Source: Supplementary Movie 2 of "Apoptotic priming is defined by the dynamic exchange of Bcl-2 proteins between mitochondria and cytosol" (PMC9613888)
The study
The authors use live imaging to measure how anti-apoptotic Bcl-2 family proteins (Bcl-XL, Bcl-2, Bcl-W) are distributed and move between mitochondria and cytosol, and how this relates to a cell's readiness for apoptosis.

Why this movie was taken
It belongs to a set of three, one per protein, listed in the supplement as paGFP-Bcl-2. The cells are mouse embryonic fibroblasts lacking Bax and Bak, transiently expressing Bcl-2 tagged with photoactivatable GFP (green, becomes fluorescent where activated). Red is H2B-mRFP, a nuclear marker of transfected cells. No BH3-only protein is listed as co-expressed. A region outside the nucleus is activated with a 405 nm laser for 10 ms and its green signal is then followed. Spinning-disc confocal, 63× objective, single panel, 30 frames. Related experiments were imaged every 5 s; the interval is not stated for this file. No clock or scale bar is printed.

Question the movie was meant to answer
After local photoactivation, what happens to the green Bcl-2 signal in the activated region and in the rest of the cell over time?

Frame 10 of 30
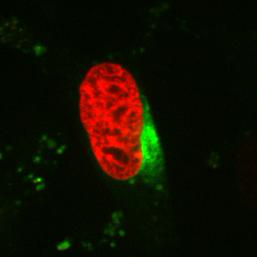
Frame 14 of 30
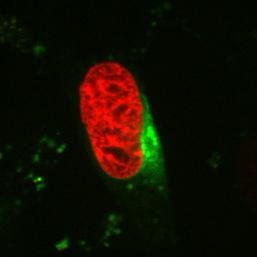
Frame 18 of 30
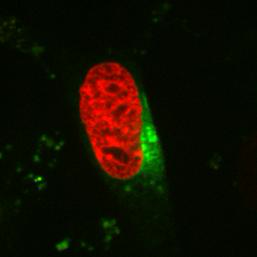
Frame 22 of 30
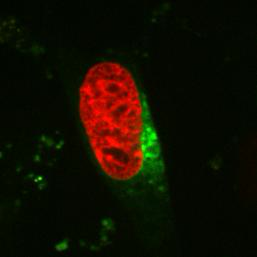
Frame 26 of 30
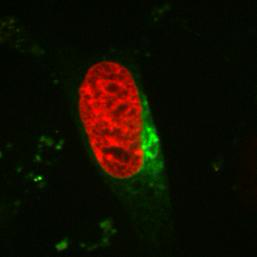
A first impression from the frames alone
Mobile Bcl-2 reaches distant cytoplasm without visibly labelling distant mitochondria-like organelles. Frames show: the distant signal is a faint smooth wash with no threads or grains emerging by frame 30. Release into cytosol followed by rebinding should make remote mitochondria stand out, as the earlier notes report for the Bcl-XL and Bcl-W companion movies. Inference: the mobile fraction is either confined to another membrane such as ER, or is not competent to re-enter mitochondria. The second option would be a functional difference between family members. Low signal could also hide weak labelling.

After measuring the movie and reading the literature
Bcl-2 haze spreads slowly without visible distant mitochondria
In the one Bcl-2 cell filmed, protein leaving the lit-up spot spreads outward over about two minutes as a smooth haze without visibly lighting other mitochondria, which may mean it moves along the endoplasmic reticulum, but no marker was imaged that could show this.

What could not be tested comes first. There is one Bcl-2 movie of one cell, with neither a mitochondrial nor an ER marker. The reader's mechanism, ER confinement or failure to re-enter mitochondria, cannot be decided from it. 

Bcl-2 family proteins are thought to leave mitochondria and return. If recapture is efficient, photoactivated protein should light mitochondria elsewhere. In the Bcl-XL, Bcl-W and Bcl-XL+Noxa movies it visibly does (3 of 5 companions opened). In the tBid and Bad movies too little leaves to judge. 

In the Bcl-2 cell (1 of 1) a weak haze grows around the patch as the patch dims. Where bright enough to measure, mainly 3-9 µm from the patch, it is smoother than Bcl-XL at the same brightness: texture ratio 0.24 over 6 positions against 0.49 over 23. Dimmed and recompressed Bcl-XL remains textured. Farther out the comparison weakens, and on the far side of the nucleus it is uninformative. Bcl-W also has smooth dim areas, 0.19 at gain 11-15, so smoothness alone is not peculiar to Bcl-2. 

The haze arrives later with distance, half-maximum moving from frame 13 to frame 22. Diffusion at 0.3-0.5 µm²/s fits better than one-rate well-mixed release, 2.4 against 3.9. That is modest evidence: the fit needs partly unphysical amplitudes, a shared amplitude fits poorly, and Bcl-XL shows a faster version of the same delay. 

My best guess, about 45%, is a slow mitochondrial pool plus a pool moving on a continuous membrane, probably ER. Bcl-2 is known to reside there. In the paper's Fig. 2C, two of six Bcl-2 rows, both with a BH3-only protein, show signal outlining the nucleus; four, including Bcl-2 alone, do not. Fig. S1A GFP-Bcl-2 looks mostly granular, which limits a large ER pool. Scarce distant mitochondria and slow, dim rebinding remain real alternatives. Failure to re-enter mitochondria has no direct support. 

The paper plots only loss from the activated region and reads it as slower retrotranslocation. It prints this cell in Fig. S1B without discussing the haze. Dual residence of Bcl-2 is old knowledge; what remains new is a single-cell time course. The deciding experiment is photoactivation with ER and mitochondrial markers in several cells, with ER-only and mitochondria-only Bcl-2 as references.

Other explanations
1. Few mitochondria lie in the distant areas of this narrow cell (about 25%). For: no marker; a smooth Bcl-W lamella lies beside labelled organelles. Against: mitochondria are widespread in other GFP-Bcl-2 cells. It explains smoothness, not slow arrival. 
2. Release to cytosol with slow or weak rebinding, too dim to see in two minutes (about 20%). For: Bcl-2 loses patch signal 2-3 times more slowly; repeated binding on the way would also delay distant arrival. Against: one-rate well-mixed release fits worse (3.9 vs 2.4). 
3. Codec smoothing or glare (about 6%). For: compression blocks, real codec not tested. Against: the haze grows while the patch dims, and dimmed Bcl-XL stays textured. 
4. Mobile Bcl-2 unable to re-enter mitochondria (about 4%). No direct support; mitochondrial FRAP recovers to about 45%, although ER protein in the region could contribute.

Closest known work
Nearest opened: PMC1560389 (passages). It states Bcl-2 resides at mitochondria, ER and nuclear envelope, and shows static net-like staining of ER-targeted Bcl-2-family proteins. Left as new: only the time course and smoothness of spread in one cell. 
PMC9613888 (source, opened): same cell, slower loss; does not analyse where the lost signal goes. 
PMC6414199 (opened): Bim binding to Bcl-XL and Bcl-2; passages had nothing on Bcl-2 movement. 
PMC3594749 and PMC11294475: search abstracts only; Bax exchange by photoactivation, and ER pools of Bcl-XL. 
No paper on Bcl-2 ER mobility was found in the searches, which match only titles and abstracts of open papers.

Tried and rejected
Nuclear-edge profile: not usable, red leakage and compression corrupt the edge and Bcl-XL gives a similar peak. 
Diffusion with one shared amplitude: poor in both movies; well-mixed with free amplitudes scored R² 0.93 there, better than diffusion's 0.62, but was given more freedom. The equal-terms refit favours diffusion modestly, with unphysical amplitudes at 0.3 µm²/s. 
Texture below gain 3: noise-dominated. 
Glare as the whole cause: contradicted by timing.

